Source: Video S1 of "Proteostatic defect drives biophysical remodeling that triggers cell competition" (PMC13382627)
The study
The authors use MDCK cells, a canine kidney epithelial line, carrying a tetracycline-inducible shRNA against the ribosomal protein Rpl24. They film these cells in a confluent layer, alone or mixed with normal MDCK cells, to test whether normal neighbours affect their fate.

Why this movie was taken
It is the higher-magnification view of the mixed culture with knockdown switched on. Rpl24-shRNA1 cells (GFP-positive, green) were pre-treated with tetracycline for 48 h, then plated on collagen with unlabelled normal MDCK cells at 1 shRNA cell to 10 normal cells; filming began 24 h after plating, with tetracycline present. SYTOX Orange in the medium enters only cells with damaged membranes and fluoresces on DNA; its display colour is not stated, but is probably orange or yellow. The grey image appears to be transmitted light (not stated). Single panel, confocal time-lapse, one frame every 30 min for about 24 h; the printed clock runs from 4.5 to 1414.5 min. Scale bar 10 µm. A separate movie shows the mixture without tetracycline.

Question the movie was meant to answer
What happens over a day to an Rpl24-knockdown cell surrounded by normal cells, and does it take up SYTOX?

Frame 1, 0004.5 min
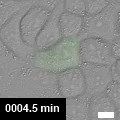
A single Rpl24-knockdown cell sits in a sheet of normal MDCK kidney epithelial cells, and its membrane appears intact at the start. MDCK cells normally hold together through cadherin junctions coupled to actomyosin, so each cell both resists and feels its neighbours' pull, and the sheet can push out a cell that fails without opening a gap. Rpl24 is a protein of the large ribosomal subunit. By now, tetracycline has driven the shRNA against it for about three days, so ribosome supply and protein synthesis are probably reduced, although GFP here marks the cell's identity and does not measure translation.

The experiment asks whether being surrounded by normal cells changes this cell's fate, since in other epithelia cells with ribosomal defects can be eliminated by fitter neighbours. Three outcomes are open: persistence, live extrusion, or death, with SYTOX entry reporting membrane rupture.

For now the knockdown cell is well integrated: it is spread over roughly 30 by 20 µm, angular, and flush against unlabelled cells on most sides. GFP fills it without blebs or fragments, and no nucleus in it is lit by SYTOX. Any weakness from losing Rpl24 is therefore not yet visible in its shape or membrane integrity.

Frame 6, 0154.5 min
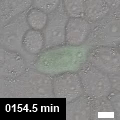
A normal neighbour has divided beside the knockdown cell, so the sheet is still proliferating and adding cells around it. The long oval cell, which had kept its shape for about 90 min, shows two bright bands toward opposite ends at 124.5 min, probably separating chromosomes. By 154.5 min two round daughters about 12 µm across lie along the mother's long axis, as expected if the spindle aligned with it. Their roundness suggests they have not yet respread, and one now lies close to the knockdown cell's edge.

The knockdown cell has not divided. It has changed from an angular shape to a slimmer, elongated one, with a tapered end reaching between two neighbours. This could reflect its own crawling, pulling at junctions or squeezing by neighbours, and one cell cannot separate these. It remains spread, retains its GFP and shows no blebs or clear SYTOX-lit nucleus, so neither extrusion nor death has visibly begun. The faint, diffuse signal in some unlabelled neighbours is too weak to read as membrane rupture.

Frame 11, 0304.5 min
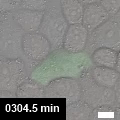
A second normal neighbour divides, this time against the knockdown cell's tapered end. It is still a broad cell, about 17 µm across, at 244.5 min, but its nucleoli are no longer distinct, as expected on entry to mitosis; at 274.5 min it is two small daughters. In the same frame the knockdown cell's taper is blunted, so the daughters' separation probably deformed that shared border, although the knockdown cell's own movement is also possible. The earlier daughters are re-entering the sheet unequally: one becomes angular and flat within about an hour, while the one nearest the knockdown cell stays rounder.

The knockdown cell extends its opposite end between neighbours, and two normal cells now bulge into its flanks. Inward-curving borders suggest the neighbours are stiffer or under higher pressure, but the knockdown cell's own protrusion could also leave this shape. In another MDCK competition model, compaction by normal cells kills the loser [PMC4848481]. Here the opposite is happening: the GFP-positive footprint grows by about a fifth after 154.5 min, without blebs or SYTOX-lit DNA, so the cell is being deformed but not compacted. The faint signal in the neighbour above it has faded, further evidence against rupture there.

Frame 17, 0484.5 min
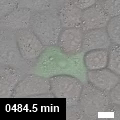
The knockdown cell is being remoulded between its neighbours, becoming a many-cornered cell with drawn-out points. Its broad end recedes mainly in the first 90 min, while the neighbour beneath it widens into the space; by 424.5 min the opposite end has sent a sharp corner between two normal cells. Contact is kept throughout, and its footprint holds at roughly 430 µm², so this looks like border exchange within an intact sheet, but crowding and crawling remain inseparable.

Neighbours now bow into the knockdown cell on three sides, including the compact, dark-edged cell at its leading end, a daughter of the 274.5 min division that has not flattened. That persistence strengthens the case for a pressure or tension imbalance, with the knockdown cell probably the softer partner.

Several round bodies about 2 µm across lie in its cytoplasm at 484.5 min. They may be vacuoles, lysosomes or lipid droplets. At least one such body was already there near its tapered end from about 124.5 min, so they are not clearly a new stress response, and focus affects how many are seen. GFP is retained and no SYTOX-lit nucleus appears, so the membrane still seems intact. Faint, cell-wide signal returns in normal neighbours without a sharply lit nucleus or collapse, which argues against their rupture.

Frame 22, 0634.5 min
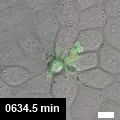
The knockdown cell dies abruptly, collapsing and breaking up in a way that looks apoptotic. It is still broadly spread at 604.5 min, but by 634.5 min only GFP-bright, lobed fragments remain, some clustered around a rounded, refractile body. Actomyosin contraction after caspase activation would explain this, though no caspase is reported here. The 30 min gap hides the order of death, detachment and extrusion. Its footprint was about the same at 604.5 as at 484.5 min, near 440 µm², so no progressive shrinkage came first. That argues against slow compaction as the trigger, despite the neighbours' sustained bulging.

One elongated GFP-positive fragment carries a patchy second signal, probably SYTOX on DNA exposed by membrane damage. GFP retained in the pieces suggests they were not all leaky when they formed.

Normal neighbours converge on the remains, and the compact cell stretches toward them, so the sheet is closing without an obvious large gap. Farther off, two rounded outlines had appeared together at 544.5 min, probably another division of a normal cell shortly before the death. The nearer one spreads again and is now tapered toward the site; respreading or pulling could explain that.

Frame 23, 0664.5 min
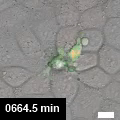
The dead knockdown cell's membrane barrier is failing further. SYTOX brightens and gathers into a patch about 6 µm across inside the elongated fragment, strengthening the earlier reading that this piece holds the exposed DNA, probably the condensed nucleus. That fragment keeps much of its GFP, perhaps because the small dye enters through lesions that release a 27 kDa protein only slowly.

Break-up was already advanced when SYTOX was weak, which fits apoptosis progressing to secondary necrosis, although lytic death within the 30 min gap is not excluded. A smooth, round body about 5 µm wide now sits beside the fragment's tip with little GFP. It may be the earlier bright lobe, swollen and diluted or leaking. The other GFP-positive pieces show no clear SYTOX, so they are either still sealed or lack DNA.

Normal neighbours stay spread around the debris with no bare gap and no SYTOX-lit nucleus, so membrane damage remains confined to the knockdown cell. The remains have not been cleared; engulfment and shedding both remain possible.

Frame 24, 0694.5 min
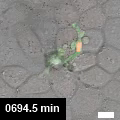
The dead knockdown cell's nuclear remnant is now strongly SYTOX-positive, so its DNA is freely open to the medium. The patchy signal has become one compact, nearly uniform mass about 3.5 by 6.5 µm, consistent with condensed chromatin filling with dye, though the coarse signal hides its true outline. GFP is barely visible there, either lost or masked by SYTOX. A small rounded fragment nearby has also lost most of its GFP, suggesting that leakage is spreading among the pieces.

The broad fragment has been drawn into thin GFP-positive strands and beads, with the DNA about 5 µm farther along the border between neighbours. Those neighbours are probably squeezing the debris as they close together, although apoptotic beading could contribute. The refractile body has blurred and darkened at its rim, perhaps because it is lifting out of the sheet, but a focus change could look similar. The normal neighbours remain spread, with no SYTOX-lit nuclei.

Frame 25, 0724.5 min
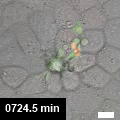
The knockdown cell's exposed nuclear remnant is breaking apart. The single SYTOX-positive mass has become one piece about 2.5 by 4 µm and a cluster of smaller pieces, roughly 1-2 µm each, spread over about 8 µm. This fits nuclear fragmentation late in death, probably as weakened chromatin is degraded and squeezed by moving neighbours. Alternatively, already separate pieces may have been drawn apart, since the coarse signal could have merged them before. The thin GFP-positive strand toward the far end has also broken or retracted, leaving a separate clump.

A normal neighbour has divided against the debris: two rounded cells about 9-10 µm across replace one broad cell, with a new border pointing toward the remains. The sheet can therefore add cells right beside a death, but one division cannot show that the death triggered it.

The refractile body remains, with its edges sharper again, which weakens the earlier suggestion that it was lifting out. Its GFP persists, and neither clearance nor neighbour rupture is evident.

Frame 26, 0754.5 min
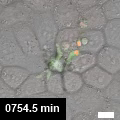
The knockdown cell's debris is being dispersed and reduced, with leakage reaching more of its fragments. The string of SYTOX-positive chromatin pieces is now two compact ones, each about 3 µm across and about 6 µm apart. The missing pieces may have been degraded, carried off or moved out of focus, or have merged. The outlying clump has lost most of its GFP and shows weak SYTOX, as expected if its membrane failed and it holds some nucleic acid.

A round body about 4 µm wide, lying within a normal neighbour's outline, also gains faint SYTOX and a trace of GFP. This could be debris engulfed by that neighbour, as epithelial cells can do, but it could equally lie on top.

The refractile body keeps its GFP and position while a strand from it lengthens between neighbours, probably drawn out by their movement. The two recent daughters below it are broadening and share a straighter border, consistent with re-entry into the sheet. No normal nucleus is brightly SYTOX-lit.

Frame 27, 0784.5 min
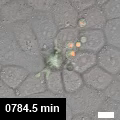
The knockdown cell's debris is rounding into separate bodies as more of its nucleic acid becomes exposed. The stretched GFP-positive fragment has become a body about 5 µm wide, with its SYTOX mass at one side and much less GFP. The outlying clump is now a sphere about 4 µm across with SYTOX inside. Loss of cytoskeletal tension and water entry could round the pieces this way. So could enclosure in neighbours' phagosomes, where acidity would also dim GFP, so fading GFP need not mean leakage alone.

The body within the normal neighbour's outline has probably moved a few micrometres and brightened with SYTOX, giving three strong pieces near the death site. The pale body beside them still lacks SYTOX, so it probably contains little DNA.

The refractile body keeps some GFP without clear SYTOX, but it has blurred and its upper strand has thinned; lifting or a focus change could explain the blur. Normal neighbours remain closely packed, with no SYTOX-lit nuclei.

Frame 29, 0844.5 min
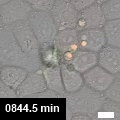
The knockdown cell's remains are being sorted into separate bodies, each moving on its own path. Two SYTOX-positive pieces come into contact at 814.5 min. One then moves about 3 µm away and now lies inside the outline of the right-hand neighbour, beside the fading pale body, while the largest body shifts the opposite way. Different directions argue against whole-field drift and fit handling by different normal cells, either dragged along their surfaces or carried in phagosomes. Only a side view could show which.

The largest body has become a sharply rimmed sphere about 5 µm wide, its SYTOX-lit chromatin still to one side and its GFP nearly gone. The outlying body has filled more evenly with SYTOX, so dye entry continues there.

The refractile body has shifted by about 4 µm. Its core has lost much of its GFP, while GFP persists along its flank and in the strand between neighbours below. It still shows no clear SYTOX, so it probably contains little exposed DNA. Normal neighbours remain packed, with no SYTOX-lit nuclei.

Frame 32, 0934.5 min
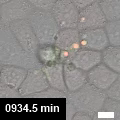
The dead knockdown cell's smallest remains are shrinking while the larger refractile body persists. The outlying SYTOX-positive body falls from about 4 to 2-3 µm across, mostly within the first hour, and moves about 2 µm from a border into a normal neighbour's outline. Shrinkage with inward movement fits digestion inside a phagosome, although continued leakage or a shift out of focus could also reduce it.

The body that had been a sharply rimmed sphere moves back about 2 µm toward the refractile body. Its rim is fainter by the last frame, but a pale part still lies beside the SYTOX-lit chromatin, about 3 µm across, so its envelope probably survives. The other two chromatin pieces barely change, so breakdown is uneven.

The refractile body broadens and dims, and its upper strand shortens, leaving GFP mainly along its flank and in the lower strand. It still lacks clear SYTOX. Normal neighbours keep continuous borders, with no SYTOX-lit nuclei, so the sheet tolerates this debris without visible secondary death.

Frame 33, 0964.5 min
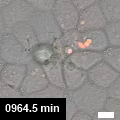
The normal neighbours are still redistributing the dead knockdown cell's remains, and the debris field is spreading apart. Three SYTOX-positive chromatin pieces move about 2-4 µm toward the right-hand neighbour while the refractile body moves about 3 µm the other way, so field drift cannot explain it. The two leading pieces now touch and have lengthened to about 4-5 µm. Shear between moving cells could stretch softened chromatin, although motion during acquisition could smear them. Both lie largely within that neighbour's outline, which fits uptake or carriage over its surface. The trailing piece sits at one side of a pale, rimmed body.

The GFP-positive strand below the refractile body is gone. In its place, two or three beads with weak mixed fluorescence lie within the outline of the normal cell beside it, as if the strand had broken up and been taken in, though beads on its surface would look alike. GFP drops in the same 30 min in the refractile body, its flank and this strand. Such a joint fall could be real loss, but a focus shift would hit all three together. The refractile body still lacks clear SYTOX, and no normal nucleus is SYTOX-lit.

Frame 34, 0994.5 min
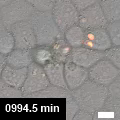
The normal neighbours keep dividing debris among themselves while the sheet goes on renewing itself. The two touching SYTOX-positive pieces have separated to about 4 µm apart within the right-hand neighbour's outline. The upper one is compact again, so last frame's lengthening was brief shear, rotation or smear. Faint specks beside the lower piece suggest that the chromatin is still fragmenting. Their continued association with that neighbour favours uptake, but cannot exclude debris on its surface.

The third piece moves about 2-3 µm back toward the refractile body and dims, through chromatin breakdown, loss of dye or defocus. It now lies beneath a small domed outline beside a newly rounded normal cell about 11 µm across. These could be daughters of one division, or a rounding cell next to debris enclosed by another.

Farther left, two rounded outlines replace a broad cell, probably another division. The refractile body persists without clear SYTOX, and no normal nucleus is SYTOX-lit.

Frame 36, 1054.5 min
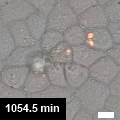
The normal neighbours are refilling the death site while holding the knockdown cell's debris. The small domed outline has become a cell-sized one about 13 µm across with a continuous border, so it is probably a respreading normal cell rather than debris alone. Its rounded neighbour is now similar in size and shares a border with it, which favours the earlier idea that they are sisters. The domed cell's outline contains the third SYTOX-positive piece and granular material, consistent with uptake, though debris on its surface would look alike.

Above it, a broad normal cell is replaced by two outlines in the last 30 min, probably by division. In that same step the refractile body shifts about 6 µm away and blurs across a border between cells below, perhaps pushed by the new daughter or riding over the sheet.

The two SYTOX-positive pieces in the right-hand neighbour barely move, suggesting stable retention. No normal nucleus is SYTOX-lit, so these debris-associated cells still appear intact.

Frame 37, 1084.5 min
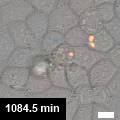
The normal cells at the death site are flattening back into the sheet while still carrying the knockdown cell's debris. The domed cell loses the sharp edge it had against its right-hand neighbour, as expected if it spreads and lowers its steep side, although a focus change could also soften that edge. Its SYTOX-positive piece moves about 2 µm toward this border and becomes compact and bright again, so its dimming at 994.5 min was probably defocus rather than chromatin loss. Granules remain beside it, still consistent with uptake but not proof.

The other two chromatin pieces keep their spacing and shift about 1.5-2 µm in the same direction as the refractile body and nearby cell borders, so the debris is now probably riding with local sheet movement. The refractile body looks sharper and still lacks clear SYTOX.

Below and to the right, two small rounded outlines replace a broad normal cell, probably another division. No normal nucleus is SYTOX-lit.

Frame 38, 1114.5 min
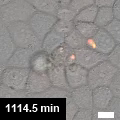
Normal cells keep dividing around the death site, and their rearrangement probably carries the chromatin debris. Above the domed cell, a broad cell is replaced by two small outlines pinched at a shared waist, which fits cytokinesis. Farther right, a cell with pale bands toward opposite ends has become two flattened outlines with a dark border between them, probably another division. The recent daughters to the lower right are broadening back into the sheet.

All three SYTOX-positive pieces shift about 2 µm along with the nearby border between normal cells, consistent with retention in or on those cells. The upper pair touch again. The third piece sits at one side of a rounded outline about 5 µm across, perhaps a phagosome or a remnant of the dead cell.

The refractile body instead moves about 3 µm the opposite way while borders beside it barely shift. That weakens my earlier idea that it rides with the sheet, and its wider dark halo suggests it lies loosely on top. No normal nucleus is SYTOX-lit.

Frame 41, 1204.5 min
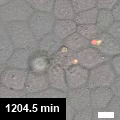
The recent normal daughters settle into the sheet while the knockdown cell's chromatin debris is turned, carried and slowly losing its dye-lit DNA. The waisted pair above the death site becomes two polygonal cells, each about 11-13 µm wide and joined by a straight border, which strengthens the earlier reading of cytokinesis.

The touching SYTOX-positive pieces rotate by roughly 60 degrees, mostly in the last hour, and move about 2-3 µm toward the right-hand cell. Their combined SYTOX signal falls by about a quarter, while the third piece keeps its own, so bleaching or a general focus change is a poor explanation. The leading piece now reaches into that cell's outline while the other stays near a junction of several cells. Border rearrangement could turn surface debris, but so could movement of a phagosome.

The third piece shifts about 3 µm toward the lower right and loses its surrounding rim, through compaction, rupture or defocus. A granular body about 4 µm wide sharpens at the domed cell's upper corner with weak mixed fluorescence, perhaps digesting debris or autofluorescent lysosomes.

The refractile body barely moves, still lacking clear SYTOX, so it has not been cleared. No normal nucleus is SYTOX-lit.

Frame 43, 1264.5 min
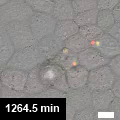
The knockdown cell's refractile remnant has probably been lying on top of a sheet that had already closed beneath it. It barely moves until 1234.5 min, then slides about 9 µm within 30 min to lie over the normal cells below, while nearby borders hold their places. Where it had been, smooth normal cell surface appears with no gap. This strengthens the surface-debris reading and fits shedding of the corpse from the apical side, though the movie cannot show whether medium flow or cell motion moved it. Dark granular debris with faint GFP stays behind at the edge of the domed cell, so that part is held more firmly.

The SYTOX-positive pieces, in contrast, shift only about 1-2 µm. The touching pair first draws together and then separates, now about 3 µm between centres, and remains near the right-hand cell's border. Its SYTOX signal has dropped by a further 30% or so while the third piece's holds, so DNA is probably being broken down selectively in the pair. The granular body at the domed cell's corner persists. Such different mobility supports firmer retention of the chromatin, by adhesion or uptake. No normal nucleus is SYTOX-lit.

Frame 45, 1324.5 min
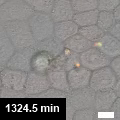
The chromatin pair beside the right-hand cell abruptly loses most of its dye-lit DNA. Its SYTOX signal falls by about two-thirds between 1264.5 and 1294.5 min, in both partners, while the third piece and the granular body barely dim in that step. A general focus or bleaching effect would have hit these too, so DNA digestion is likely, as when lysosomal DNase II degrades engulfed apoptotic nuclei [PMC3596287]; a local change in depth remains possible. One partner keeps its signal in the GFP channel, so protein or autofluorescent lysosomal material may outlast the DNA.

The refractile remnant is probably tethered to the sheet, not free on top of it. By 1294.5 min it has swung about 9 µm back to the granular debris at the domed cell's edge, then moves only about 1 µm. A dark strand links it to that debris, so a flexible attachment would explain both excursions. Where it had lain, two intact normal cells share a border, confirming that the sheet is closed there. Its GFP, hardly detectable for the previous hour or more, is faintly visible again, so part of the earlier loss was a change of focus or height. It still shows no clear SYTOX. No normal nucleus is SYTOX-lit.

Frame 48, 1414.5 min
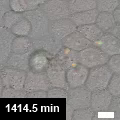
By the end of the day the normal cells have rebuilt the sheet and are still multiplying, and they have removed much of the dead knockdown cell's exposed DNA but not its corpse. In the last 30 min, two rounded outlines about 10-12 µm across replace a broad cell to the left, probably a division, and more rounded cells lie beside them. Below the refractile remnant, another pair has gained a straight shared border since 1384.5 min.

The remnant shifts only about 1 µm and stays joined to the domed cell's debris, which supports the tether. That debris loses its faint GFP and becomes scattered granules, probably through breakdown, although the sharper focus reveals granules elsewhere too.

The SYTOX signal of the pair at the right-hand cell is now only about 3% of its level at 994.5 min, with one partner seen mainly in the GFP channel. The third piece, steady until about 1324.5 min, has also fallen by more than half. Continued digestion would explain both, strengthening my earlier suggestion, though a late shift in depth could contribute.

No normal nucleus is brightly SYTOX-lit. This cell died at about 10 h and then took up SYTOX, but one cell cannot show that its neighbours caused the death.

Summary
MDCK cells form a sheet whose junctions and actomyosin let neighbours deform, replace and close over one another. The Rpl24-knockdown cell, probably short of ribosomes, began spread and integrated (4.5 min). Over the next 10 h it kept its GFP and contacts but was remoulded, with normal neighbours bowing into its flanks by 304.5-484.5 min. It was not compacted: its footprint rose by about a fifth between 154.5 and 304.5 min and then held until 604.5 min. Between 604.5 and 634.5 min it collapsed into GFP-positive fragments, which looks apoptotic. SYTOX was weak in one fragment at 634.5 min, gathered there at 664.5 min and strong by 694.5 min, fitting later membrane failure (secondary necrosis). The chromatin then split into several bodies, each carried by or over different normal cells. Neighbours closed the site without an obvious gap and kept dividing, before the death (154.5, 274.5 and probably 544.5 min) and probably repeatedly after it (724.5 min onward). The chromatin pair at one neighbour lost nearly all its SYTOX signal between 994.5 and 1414.5 min. At the end the sheet was continuous, but a refractile remnant and a few weak SYTOX-positive pieces remained.

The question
The movie answers the descriptive question clearly for one cell: surrounded by normal cells, the knockdown cell died at about 10 h of filming and its remains took up SYTOX. The frames from 604.5 to 694.5 min show this, and those to 844.5 min show SYTOX in separated pieces. No normal nucleus became brightly SYTOX-lit, so visible membrane damage stayed with the knockdown cell.

It only partly addresses how the cell died, because collapse fell within one 30 min gap and no caspase marker was used. It cannot show that normal neighbours caused the death. The study's two wide-field movies help with whether this cell is unusual. In one, GFP-positive area falls by about a third over 24 h as several cells fragment, while others survive; in the other it rises by about 30% with few SYTOX-lit bodies. These are probably the mixtures with and without tetracycline, although the frames carry no label. They would tie death to knockdown, but knockdown cells cultured alone are still needed to test the neighbours' role.

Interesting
1. The knockdown cell died abruptly while still broadly spread, after hours of neighbours bulging inward and with no loss of area. In Scribble-knockdown MDCK cells, compaction by normal cells is what kills [PMC4848481], so this death may instead reflect a stressed cell reaching an internal threshold. Confidence is moderate for the sequence, low for the cause. Test with a caspase reporter, junctional laser cuts and 2-5 min imaging.

2. The corpse separated into parts with different fates. A refractile remnant persisted for about 13 h without clear SYTOX, late on visibly tethered, while chromatin stayed with normal cells. The pair at one neighbour lost about 97% of its SYTOX signal over 7 h; a third piece held its signal until about 1324.5 min. MDCK neighbours can engulf apoptotic debris into phagosomes that acquire lysosomal features [PMC5158079], so some DNA may have been digested while the remnant awaited shedding. Confidence is high for the remnant's persistence and moderate for DNA loss, since depth could contribute, but low for engulfment. Test with membrane-labelled neighbours, z-stacks, a pH-sensitive reporter and phagocytosis or lysosome inhibitors.

3. Several normal cells probably divided near the death site. Dying cells or freed space could stimulate division, but the sheet was already proliferating, so confidence is low. Test by mapping divisions against distance and time from many deaths, with laser-killed normal cells as controls.

